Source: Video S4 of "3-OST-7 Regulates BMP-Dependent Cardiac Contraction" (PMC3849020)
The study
The authors inject zebrafish embryos at the 1–2 cell stage with antisense morpholinos against 3-OST-7, an enzyme that adds a rare sulfate modification to heparan sulfate chains on cell-surface and extracellular matrix proteoglycans. They then examine the heart and circulation of the living embryos, mainly around 48 hours post fertilization.

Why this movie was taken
It is part of the basic description of the knockdown embryos, and is paired with a separate movie of the trunk of an uninjected wild-type control. It is a single greyscale view of the trunk of one 3-OST-7 morphant. The image looks like transmitted light; no fluorescent marker or colour is mentioned for it. Which of the two morpholinos was used, the exact age (probably about 48 hours), the frame interval and the scale are not stated, and no clock or scale bar is visible in the frames supplied. The file has 70 frames.

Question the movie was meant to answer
What is the state of blood circulation in the trunk of an embryo injected with 3-OST-7 morpholino?

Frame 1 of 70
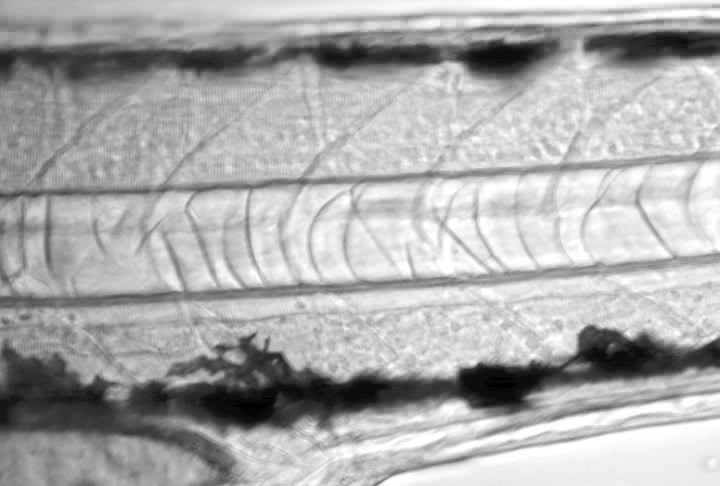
This embryo's trunk carries the main circuit that blood would follow between heart and tail. The head lies toward the tapering yolk extension's opposite end, since that extension finishes near the vent. Large vacuolated cells fill the notochord, their membranes crossing it as curved partitions, and chevron-shaped myotomes flank it. The dorsal aorta normally runs just beneath the notochord, carrying blood tailward; the posterior cardinal vein below returns it to the heart, while intersegmental vessels climb between the somites. In a normal embryo at about 48 hours, the heartbeat pushes red cells through this loop in pulses.

The experiment tests whether that loop still works after loss of 3-OST-7, which modifies heparan sulfate. Blood cells serve as natural flow tracers, so stalled circulation could reflect a weak heart, blocked or unformed vessels, or too few blood cells.

The trunk itself has differentiated well: its muscle fibres show sarcomere striations, its notochord is inflated, and melanophores line its dorsal and ventral edges. Faint lines below the notochord may be vessel walls, but muscle overlies them. A few small rounded bodies there might be blood cells, yet no dense column of them is evident. Whether anything flows cannot be judged from one frame.

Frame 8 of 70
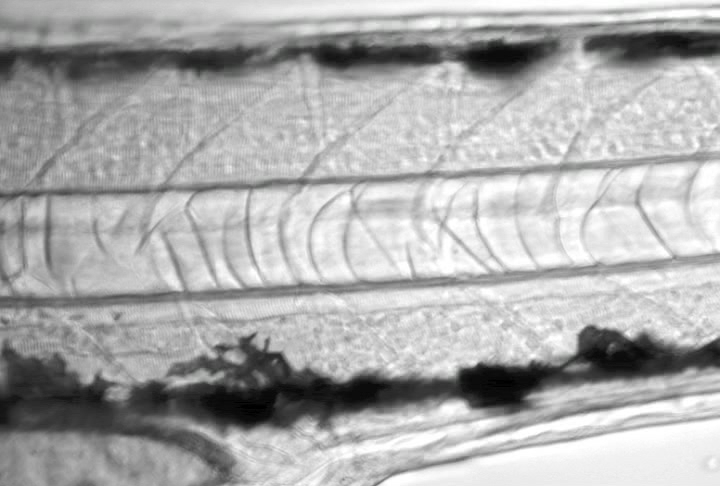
Blood is moving around the whole trunk loop, though with very few cells. In the dorsal aorta, just beneath the notochord, two cells travel tailward together, gaining about 0.35 somite by frame 6, and a third cell enters behind them. The notochord and muscle stay in place, so the embryo is not simply drifting, and these bodies behave as blood cells in an open lumen.

The aorta also feeds a branch: the single cell lying about two somites farther tailward at frame 1 leaves the aortic line and climbs an intersegmental vessel, making that vessel arterial. In the next intersegmental vessel toward the head, cells descend instead, and below the aorta a pair of cells moves headward by about a sixth of a somite along the posterior cardinal vein. That is return flow, faint because muscle and pigment overlie the vein. In other zebrafish embryos blood can likewise rise in intersegmental arteries, cross the dorsal longitudinal vessel and descend in intersegmental veins [PMC5747476].

The positions change at frames 4 and 6 and nothing changes at 7 or 8, but the embryo's tissues and noise also stop changing then, so repeated video frames explain the hold better than a pause in flow.

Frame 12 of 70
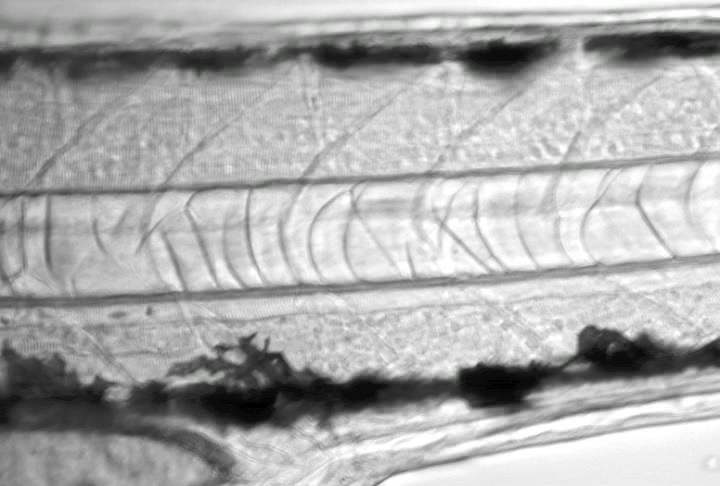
Plasma keeps creeping tailward through the dorsal aorta, carrying two blood cells with it. The elongated follower and the angular cell ahead both advance by roughly a quarter to a third of a somite, in two steps they share, so a common push on the fluid, probably from the heart, explains their motion. The holds between steps are repeated video frames and not a heartbeat count. A third cell behind them stays at the mouth of a more head-side intersegmental vessel, so it has probably lodged or lingers at that branch point.

The leading cell changes from angular to compact and the follower closes some of the gap, as expected if cells tumble and travel at different depths in the flow. The dark bodies in the dorsal part of the arterial intersegmental vessel climb toward the dorsal longitudinal vessel.

Return flow is visible too: the cell that had been descending the venous intersegmental vessel reaches the posterior cardinal vein by frame 9 and turns headward, while the pair already in that vein moves on toward the head. Perfusion is therefore present through the circuit, but cell delivery is sparse.

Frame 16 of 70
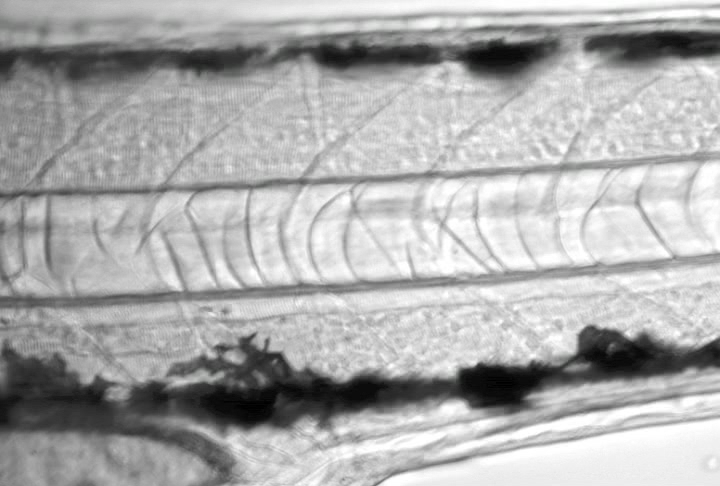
The dorsal aorta keeps carrying the same two blood cells tailward, and the push is strongest so far at frame 14. The elongated follower covers about two-thirds of a somite over frames 14 and 16 and the leader slightly less, narrowing the gap between them. Their second advance is about half the first, which fits a pressure pulse that fades. Unequal speeds suggest that the cells lie at different depths in the flow, since fluid moves faster in mid-lumen than near the wall.

The dark body in the dorsal part of the arterial intersegmental vessel clears into the dorsal longitudinal vessel at the same update as the large aortic move, then heads toward the head there by frame 16. That branch is therefore open and flows dorsally.

In the venous intersegmental vessel toward the head, a cell passes beside the aorta and continues ventrally, while the cell ahead of it runs headward along the cardinal vein by about 0.15 somite per update. The third aortic cell still sits at its branch mouth, so not every cell follows the plasma. Cell traffic remains very sparse.

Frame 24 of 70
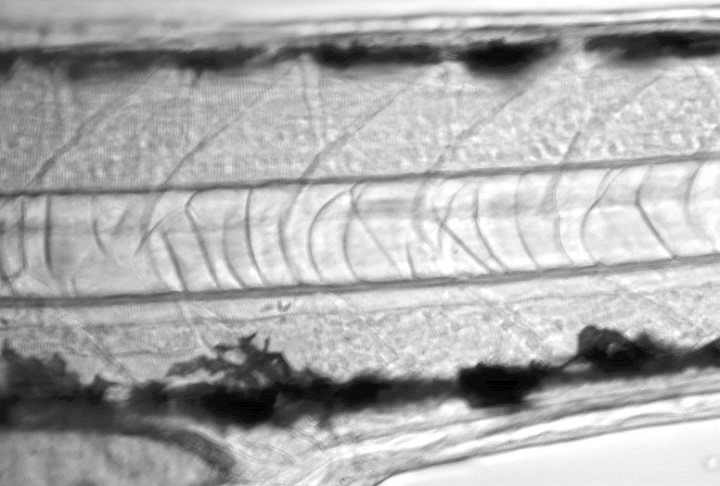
Aortic flow slows and then recovers, moving the two blood cells tailward together by a little under half a somite. Allowing for the repeated video frames, their three real advances differ: under a tenth of a somite at frame 19, about a fifth at frame 21, then somewhat less at frame 24. Coming after the large step at frame 14, this slow-fast-slower sequence supports pulsatile flow. The slow step is probably the low-pressure part of a heartbeat; the cells still move forward and no backward slip is seen.

The gap between the cells now stays nearly constant, so they probably ride at similar speeds. The leader takes on a V-like outline, which could be a tumbling flattened red cell.

The third cell, held near the head at the mouth of an intersegmental vessel, begins to turn dorsally at frames 21 and 24, so that vessel also draws blood from the aorta. Two cells continue headward in the cardinal vein by roughly a tenth of a somite per update, so the venous side keeps draining. By frame 24 a dark body hangs beneath the dorsal pigment at the top of the venous intersegmental vessel, the next cell in line to return. The loop is open but carries very few cells.

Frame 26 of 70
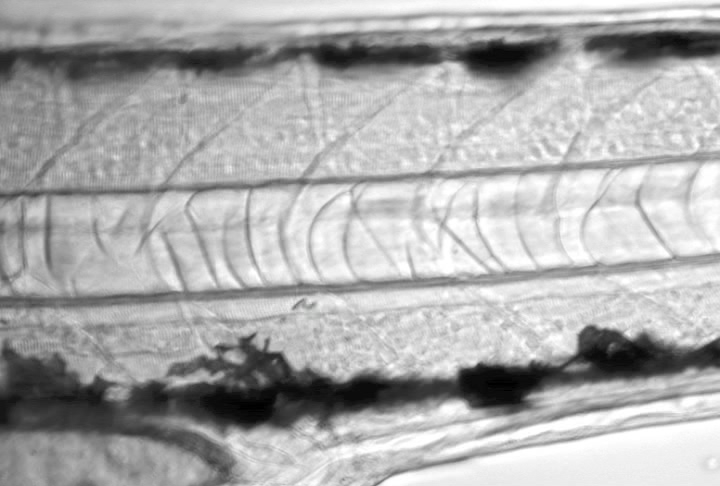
Tailward flow in the dorsal aorta continues. After no change at frame 25, a repeated image, both blood cells advance at frame 26 by roughly a fifth of a somite, so the push has not weakened again. The two now look joined or overlapping; they may have touched or may only overlap in projection. They have reached the mouth of the arterial intersegmental vessel that took an earlier cell, a place where they could part.

The dark body that hung from the dorsal pigment at frame 24 has come away from it and now lies lower in its intersegmental vessel, with a second, blurrier body a little below. Earlier cells in this same vessel travelled down to the cardinal vein and then headward, so this is a venous branch returning blood, and the new bodies are most likely descending too. Farther toward the head, the cell that had been held at a branch mouth continues climbing out of the aorta. Two cells also move on headward in the cardinal vein. Blood therefore rises in one intersegmental vessel and falls in its neighbour, as normal for alternating arteries and veins, with few cells in each.

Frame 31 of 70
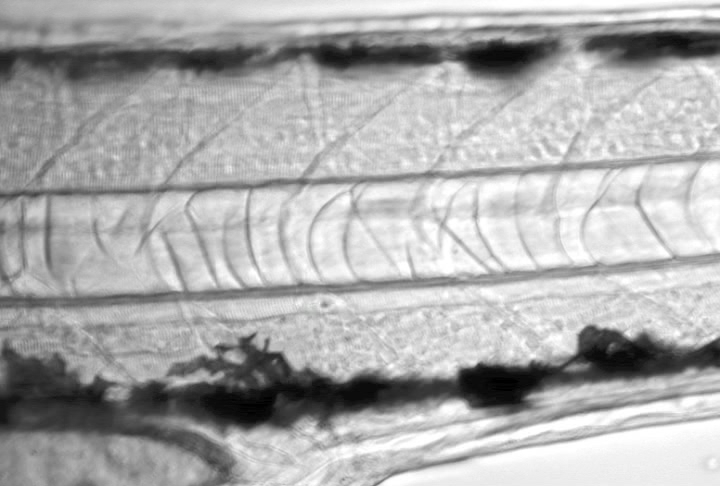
The two aortic cells separate at a branch point: one, probably the follower, leaves the aorta at frame 29 and climbs the arterial intersegmental vessel, rising by half a somite's length more by frame 31. The other stays in the aorta just past the branch, barely advancing at frame 29 and then by about a tenth of a somite at frame 31, with no backward slip. Their parting explains why the joined, wavy outline becomes a single cup and then a compact body. The faster climb of the branch cell shows that pressure is still available, so the slow step of the other need not mean a failing heartbeat. The branch may be taking much of the flow, although a weak phase of the pulse could add to the slowing.

The bodies in the neighbouring intersegmental vessel descend about half a somite's length over the interval, passing from the dorsal muscle to the level of the notochord. This confirms ventral, venous flow there. Cells continue headward in the cardinal vein. Two more cells leave the aorta's head-side end through its intersegmental branch, so the few cells delivered are being shared among several open vessels.

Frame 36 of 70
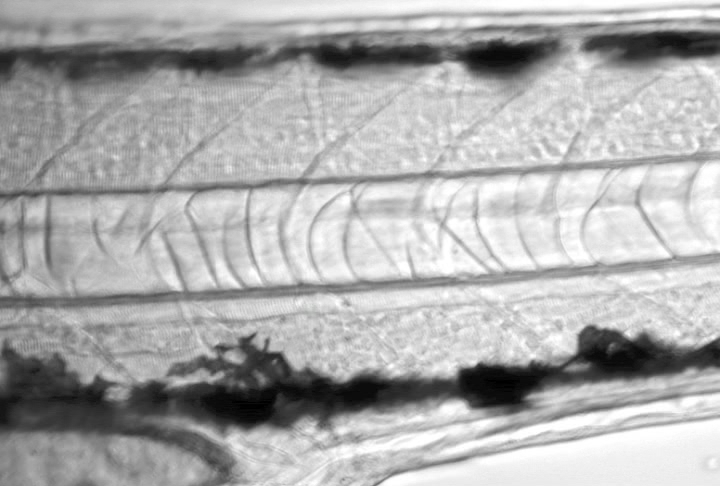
The remaining aortic body moves slowly, creeping tailward by about a tenth of a somite at frame 34 and half that at frame 36, with no backward slip. Its former partner does the opposite in the arterial intersegmental vessel, climbing about half a somite's length at each update and reaching the dorsal pigment by frame 36. Flow through the loop has therefore not stalled; blood is being drawn up the branch while the aortic segment beyond it flows more slowly. Loss of flow into that branch probably contributes to the slowing, though a weak heartbeat or a position near the vessel wall could add to it.

The body also grows smaller and fainter, so it is probably turning or shifting in focus.

At least two cells keep descending the venous intersegmental vessel beside the notochord, and others move headward in the cardinal vein, one gaining about an eighth of a somite at frame 36. Near the head a new cell appears in the aorta at frame 36. Cells are few, but arterial, connecting and venous parts of the circuit all carry them.

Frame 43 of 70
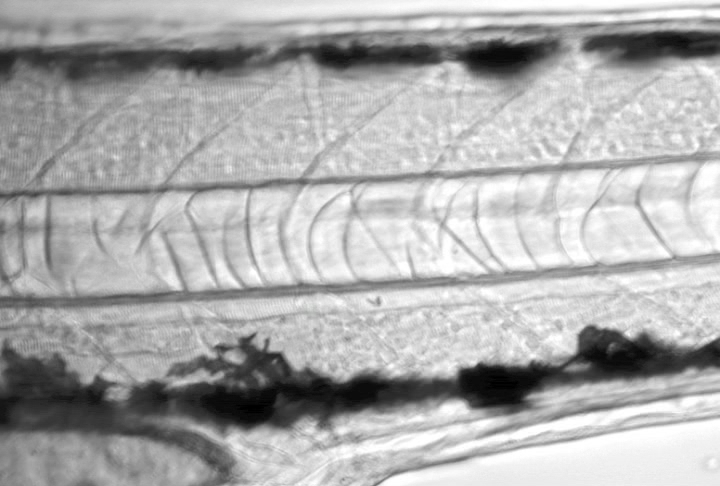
The push on aortic blood strengthens, and two cells show it together. The older body advances by under a tenth of a somite at frame 39 and about 0.15 at frame 41; a newer cell nearer the head, which entered at frame 36, gains about 0.16 and then 0.3. A rise shared by cells more than two somites apart points to a pressure pulse from the heart better than to one cell changing depth. The stillness at frames 40, 42 and 43 comes from repeated video frames and does not show a stall.

The older body darkens and regains a V-like outline by frame 41, so it had turned or drifted out of focus and not left the vessel. The newcomer covers about twice the distance at each update, upstream of the arterial branch where some flow turns off.

The cell that climbed that branch now enters the dorsal longitudinal vessel and travels headward. In the neighbouring venous branch, a descending cell reaches the level of the aorta, and cardinal-vein cells move on toward the head. The whole loop is working, with sparse cells.

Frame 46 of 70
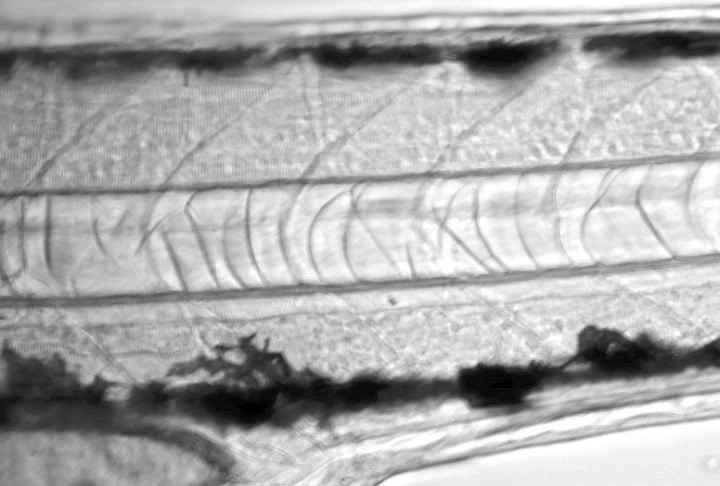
Aortic flow settles to a slower, even drift. The older body advances tailward in two small steps at frames 44 and 46, totalling about an eighth of a somite, while the newcomer upstream takes two near-equal steps of about a fifth of a somite each. A further cell follows from the head, and one more appears at the head-side edge by frame 46, so delivery is picking up although cells stay well separated. The older body turns from a V outline to compact, as a flattened cell would.

The venous branch now completes its route: a cell that descended beside the notochord passes the level of the aorta at frame 44 and nears the cardinal vein by frame 46. Cells already in that vein move headward by about a tenth of a somite or slightly more per update.

A short dark projection appears just beneath the dorsal pigment at the top of the same venous branch. It is probably another cell starting down, since earlier cells took this path. In the next intersegmental vessel toward the head, cells are climbing.

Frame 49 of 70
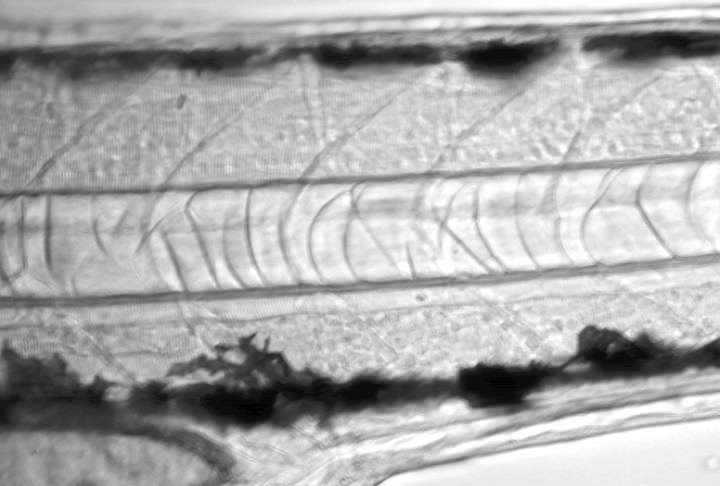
A pulse drives blood along the whole visible aorta. After no change through frame 48, the older aortic body moves tailward by about a fifth of a somite at frame 49, nearly three times its last step, and three newer cells nearer the head jump by about 0.3 to 0.4 somite at the same update. So many cells accelerating together is strong evidence for a shared push from the heart, and makes drift of one cell into faster mid-lumen flow unnecessary.

In the venous intersegmental vessel, the dark projection beneath the pigment has become a compact body about a sixth of a somite lower, repeating the descent followed earlier from the same place. Another cell ahead of it in this vessel is now entering the cardinal vein, so its arrival there is seen.

The fainter body in the neighbouring intersegmental vessel toward the head is climbing, up by about a quarter of a somite's length since frame 46. That vessel is therefore an artery and its neighbour a vein. The circuit is open beyond the aorta, but carries few cells.

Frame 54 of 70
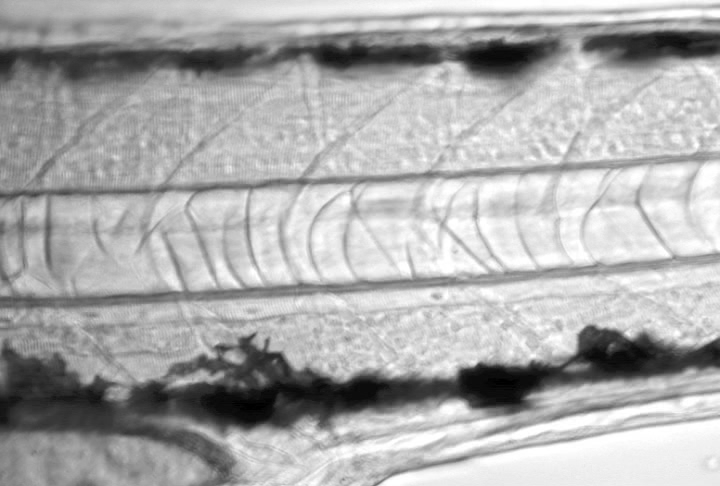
Tailward flow in the dorsal aorta relaxes after the surge at frame 49. The older body advances only about an eighth of a somite in total at frames 51 and 54, and three cells nearer the head also take shorter steps, each of about 0.1 to 0.15 somite. The slowing is shared, so it belongs to the pulse and not to one cell drifting to the wall. No cell slips backward, so the heart still moves blood between surges.

Both intersegmental bodies travel on. The one in the more tailward vessel descends slightly at frame 51 and by about 0.3 somite's length at frame 54, while the one toward the head climbs to the dorsal pigment. A cell that came down the venous branch has entered the cardinal vein and turns headward there. Venous return is thus followed from the dorsal trunk to the vein.

At least two of the aortic newcomers are faint and elongated, easy to miss against the muscle. Cell traffic is sparse, with four cells spread over about two and a half somites of aorta.

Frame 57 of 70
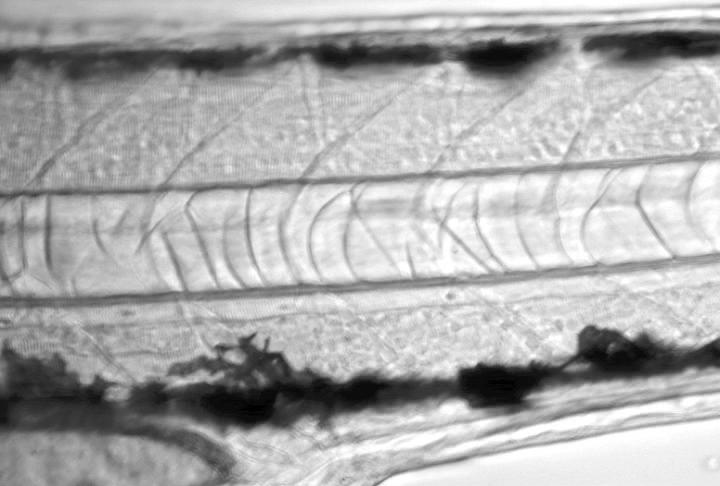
The dorsal aorta is delivering several blood cells in a loose series. After frame 55, which repeats the image before it, three faint, elongated cells nearer the head all move tailward at frame 56 by about a quarter of a somite. Their matched move, at the same update as the older body, shows a shared push on the fluid, probably from the heart, now rising again.

The older body advances only about a tenth of a somite, less than half as far. It lies beyond an arterial intersegmental branch, whereas the newcomers are still upstream. When it was upstream itself, it averaged about 0.18 somite per update, closer to theirs, and it slowed on passing the branch where its partner turned off. Diversion of flow into the branch is therefore the simplest explanation for its lag, though a position near the wall could contribute.

Earlier near-stalls read from this single body overstated how weak the heart's push was. Cells also descend the venous intersegmental vessel, and another appears at its top, while cardinal-vein cells continue headward. Cells remain few and widely separated.

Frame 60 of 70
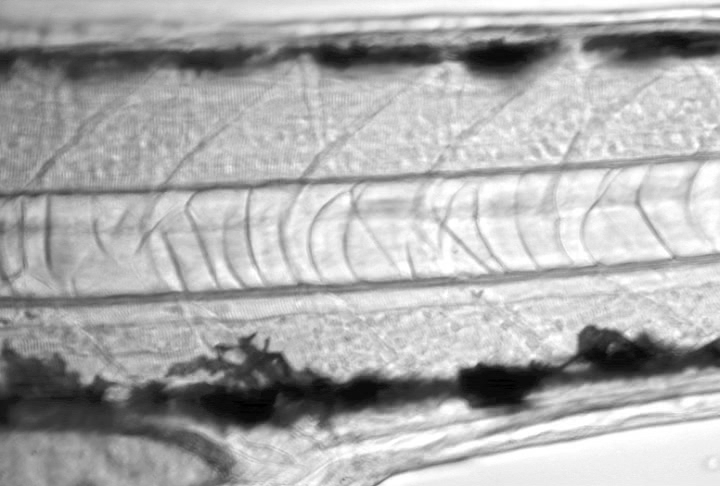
A stronger pulse moves all aortic cells, and another enters from the head. Nothing shifts at frame 58. At frame 59 the older body moves tailward by about a fifth of a somite, twice its previous step, and regains its V-like outline; two newcomers advance by about a third of a somite at the same update. The simultaneous surge is best read as a heartbeat, not as one cell turning into faster flow.

The leading newcomer reaches the mouth of the arterial intersegmental vessel and is starting up it, as two earlier cells did. This explains why it is lost from the aortic line. At the head-side end of the aorta in view, a small dark cell newly appears beneath the notochord.

In the venous intersegmental vessel two cells descend, one beside the notochord and one still in the dorsal muscle, and cardinal-vein cells keep moving headward. Cell delivery therefore varies, with small groups separated by cell-poor plasma. It remains sparse, and the branch takes off cells before they reach the aorta beyond.

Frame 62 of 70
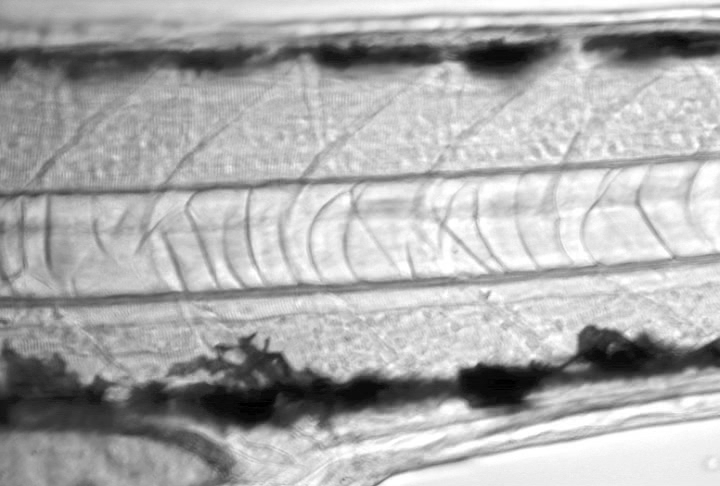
Blood is being diverted from the aorta into its arterial branch: the newcomer that reached the branch mouth at frame 59 is now beside the notochord, having climbed about 0.6 somite's length in one update. The three cells still upstream in the aorta advance by about a fifth of a somite, including the one that has just arrived from the head. The older body, beyond the branch, gains only about a fifteenth. Nothing shifts at frame 62, a repeated image.

All of these aortic steps are smaller than at frame 59, so the pulse is probably in its falling phase, yet flow has not stopped. The older body's small step fits a segment that receives only what the branch leaves. It could also travel near the vessel wall, where plasma is slowest, and the movie cannot separate these fully.

Cells continue down the neighbouring venous intersegmental vessel, one by about 0.3 somite's length at this update. Cells still arrive singly and not as a column.

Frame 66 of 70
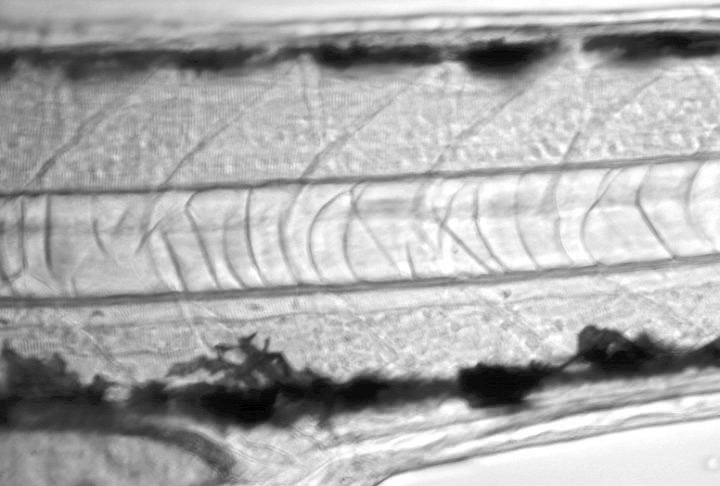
The dorsal aorta is carrying three newer blood cells tailward, still under one push. Two travel as a loose pair and the third follows more than a somite behind. Everything holds at frames 63 and 65 because those images repeat. At frames 64 and 66 the newcomers each advance by about 0.13 to 0.2 somite per update, while the older body, past the arterial branch, gains only about 0.06 and then 0.09.

By frame 66 the leading newcomer has reached the mouth of that branch. The cell that turned up it earlier keeps climbing through the dorsal muscle. This supports the idea that the branch strips cells and flow from the aorta, leaving the segment beyond it slow and almost empty.

The head-side cell changes from rounded to cap-shaped and another is a thin lens, as expected of flattened red cells turning in flow. Cells also descend the venous intersegmental vessel at the level of the notochord, and several drift headward in the cardinal vein. The aorta is perfused but poor in cells.

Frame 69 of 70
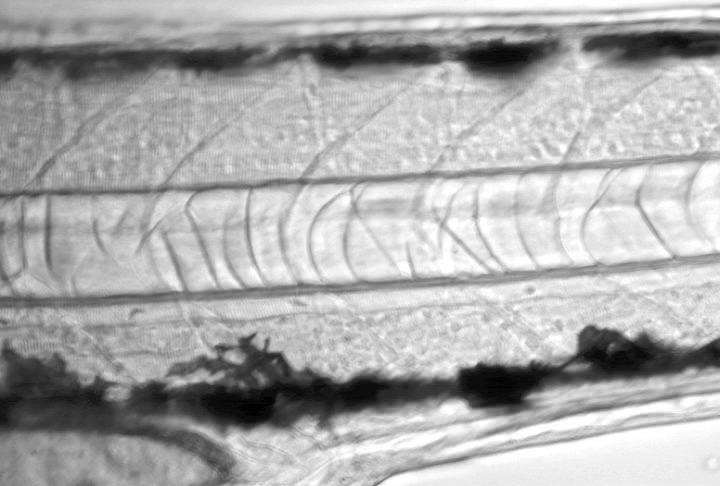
The heart gives the aortic blood a stronger push. After the repeated images at 67 and 68, the cells move together at frame 69: the two newcomers still in the aorta by roughly 0.3 somite, nearly twice their previous step, and the older body by nearly a fifth, about twice its own. Simultaneous acceleration is best explained by a pressure pulse. Shared surges at frames 41, 49, 59 and 69 come 8 to 10 frames apart, so a fairly regular beat is likely, though coarse sampling could distort its rate.

The leading newcomer leaves the aorta and enters the arterial intersegmental vessel, and the one behind it is now at the same branch mouth. The dark body below the dorsal pigment in that vessel is the cell that entered earlier, now climbing toward the dorsal longitudinal vessel.

The head-side cell lengthens into a hook, as a turning, flattened red cell might. In the neighbouring vein-type branch a cell descends past the level of the aorta. This morphant's trunk is thus perfused in pulses through arteries and veins, but carries very few cells; why they are scarce is not shown.

